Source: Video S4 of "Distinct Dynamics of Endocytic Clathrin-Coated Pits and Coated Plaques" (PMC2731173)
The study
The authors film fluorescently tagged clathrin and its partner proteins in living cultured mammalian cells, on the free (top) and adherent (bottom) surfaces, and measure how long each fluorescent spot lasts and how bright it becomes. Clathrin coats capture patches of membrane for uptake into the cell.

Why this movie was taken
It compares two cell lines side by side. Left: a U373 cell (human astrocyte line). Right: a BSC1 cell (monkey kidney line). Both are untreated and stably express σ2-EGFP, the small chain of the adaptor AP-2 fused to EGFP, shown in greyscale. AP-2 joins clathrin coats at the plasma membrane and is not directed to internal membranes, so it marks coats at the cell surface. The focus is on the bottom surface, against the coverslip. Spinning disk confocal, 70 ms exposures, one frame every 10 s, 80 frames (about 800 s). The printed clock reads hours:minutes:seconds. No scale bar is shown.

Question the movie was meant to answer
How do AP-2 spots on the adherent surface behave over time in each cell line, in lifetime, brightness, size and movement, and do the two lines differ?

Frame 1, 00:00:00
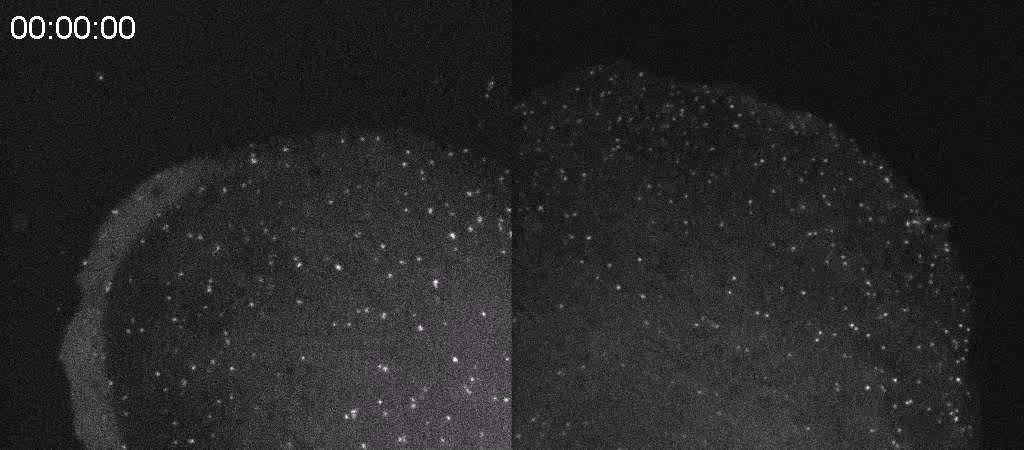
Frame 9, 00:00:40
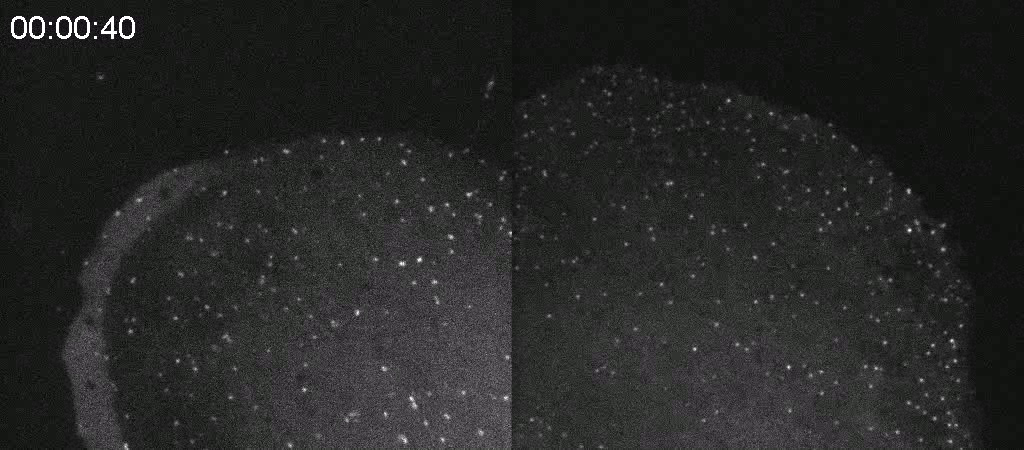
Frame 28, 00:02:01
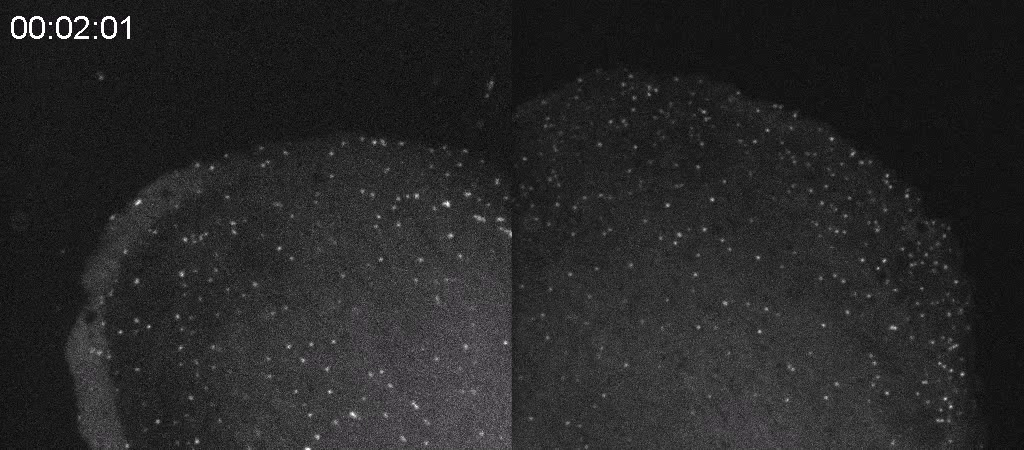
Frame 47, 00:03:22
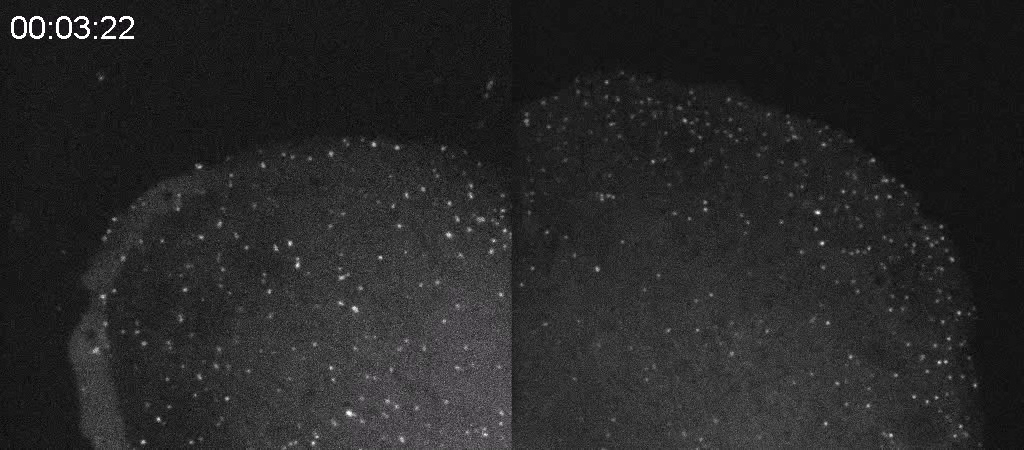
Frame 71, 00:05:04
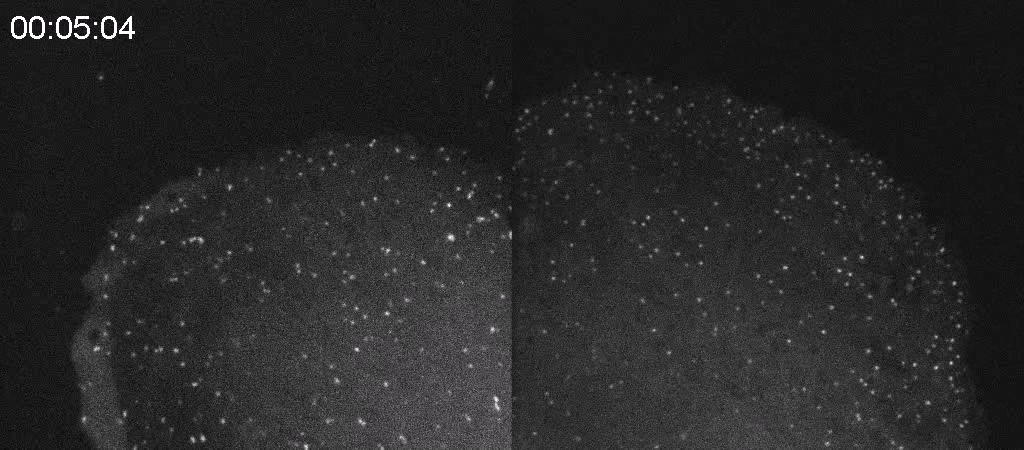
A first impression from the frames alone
A coat-poor edge band turns into coat-rich membrane, lobe by lobe, as it retracts. Frames: the band starts hazy with few coats. Its upper lobe dims and gains many coats from about 4:13 on, while the lower lobe stays hazy and sparse and gains coats mainly after about 9:00. The haze and the low coat number disappear together in each lobe, at different times in the same cell. Inference: a local change, such as thinning, closer contact with the glass, loss of branched actin or lower tension, permits initiation. A change in the whole cell's AP-2 supply would not give this order. Coats may also have existed earlier but out of focus or hidden by haze.

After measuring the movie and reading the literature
Coats fill a cell's hazy rim over minutes
In one human cell, the hazy outer rim slowly retracts and dims while endocytic coat spots become about three times denser there, but new coats start just as often in hazy as in dim rim, so losing the haze does not appear to be what lets them form.

At the start, the left edge of the one U373 cell carries a bright band about 40 pixels deep, with a darker strip behind it. A few coats sit on its outer margin and inner boundary, with little between. Over 13 minutes the edge retracts, the haze fades and coats fill in. Haze falls and coat density rises in 10 of 10 rim sectors of this cell; density rises 2.9-fold in the upper lobe and 3.7-fold in the lower.

This is not a visibility effect: average spots pasted into haze, dim lamella or late rim are found at 99-100%, and spot width is constant. Older coats hardly drift in. Deep interior density and the BSC1 count stay flat, though a milder rise extends to 40-80 pixels from the edge.

The lobe-by-lobe story is weaker. The upper lobe loses haze sooner (half-time 183 against 305 s) and fills sooner (264 against 325 s), but the lower lobe has tripled well before 9:00. Haze halves before coats in 7 of 10 sectors and after in 3, and the two half-times do not correlate. Coats multiply inside haze that persists. In the other direction, the brightest residual haze stays poor at 400-600 s.

The proposed cause needed two tests. First, if haze marks membrane where coats cannot start, births should be rarer there. They are not: 45 births in haze and 31 in dim rim give a rate ratio of 1.09, with a 95% range of 0.69-1.73. Second, initiation should rise. A constant birth rate with measured lifetimes contains the observed density in 16 of 16 bins, because new coats last 193 seconds on average and a nearly empty rim fills slowly. That test is weak, and pooled births do trend upward (44 then 60, p = 0.020; each lobe alone 0.096). A modest rise is therefore open; a switch tied to haze is disfavoured.

My account is a coat-poor, lamellipodium-like edge that fills with coats made in place while retraction and haze loss run alongside. The filling is seen; the edge's identity, contact and tension are untested, and a band lifted from focus cannot be excluded.

The source paper pools lifetimes and brightness (Figures 2 and S4), and I found no analysis of the rim. Coat-poor edges and tension-dependent coats are known; a recalled U373 study I could not open may already describe the starting pattern. With one cell and no replicate in 4 movies, this is a modest new case.

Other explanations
Exclusive main causes, remaining 50%.

1. A local change in the rim raises initiation (about 25%). For: pooled birth trend p = 0.020; upper lobe loses haze and fills first; brightest residual haze poor at 400-600 s. Against: per-lobe trends not significant; and if haze loss is the switch (the reader's version, about 10%), births should be rarer in haze, but the ratio is 1.09 [0.69-1.73]; sector half-times do not correlate; coats triple inside persisting haze.

2. Early band lifted from the imaged plane or glass (about 15%). For: no z-stack or contact readout. Against: spot width constant at 1.51-1.54 px, and some early coats in the band are in focus.

3. Haze hides coats (under 5%). Pasted average spots recovered 99.3% in lower haze, 99.8% in dim lamella, 100% in late rim; at 0.75 brightness 92%, 96%, 93%. At half brightness 42% in haze against 21-22% elsewhere, a bias opposite to hiding.

4. Compression or inflow of older coats (under 3%): counts rise, little enters from inside.

5. Whole-cell AP-2 change (under 5%): interior density flat at 1.03-1.23, then 0.81; BSC1 count 217-235. The depth 40-80 px rise means a wider peripheral change is possible.

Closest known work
Nearest opened: PMC13341464 (Mondal and Kural 2026 review; passages read). Same: coat dynamics vary across cells and front to rear in migrating cells; high tension lowers initiation and prolongs lifetimes; a legend marks cell-edge areas lacking clathrin structures in an EGF-treated cell. Differs, and so left as new: following a coat-poor edge band over minutes as it retracts and fills.

PMC7722716 (Joseph 2020; passages read). Same: tension and spreading area alter coat initiation and maturation. Differs: whole-cell manipulation, no edge band.

Leads from memory, not tested: a 2015 study by Kural and colleagues of coated pits at leading edges of U373 AP2-EGFP cells, which I recall describing ventral lamellipodial membrane without pits. It would make the initial coat-poor band known. Not found by search; the id I guessed was unavailable. Willy 2017 (PMC5683759) and Ferguson 2017 (PMC5702056) were unavailable.

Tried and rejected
Haze masking (spot injection). Gross focus change (spot width). Inflow. Area shrinkage alone. Whole-cell AP-2 change. Sector coupling of haze loss and coat gain: not found. Births rarer in haze: not found. Constant birth rate: not rejected by the density curves, but pooled births trend up, p = 0.020. Threshold: the rise holds at 7-30, but at 7 the lower lobe rises only 1.6-fold (1.57 to 2.53), probably from noise. Peaks on the negated filter (313 upper, 107 lower) exceed what noise should give; I attribute them to dark rings around real spots, so they give no usable false-positive rate.

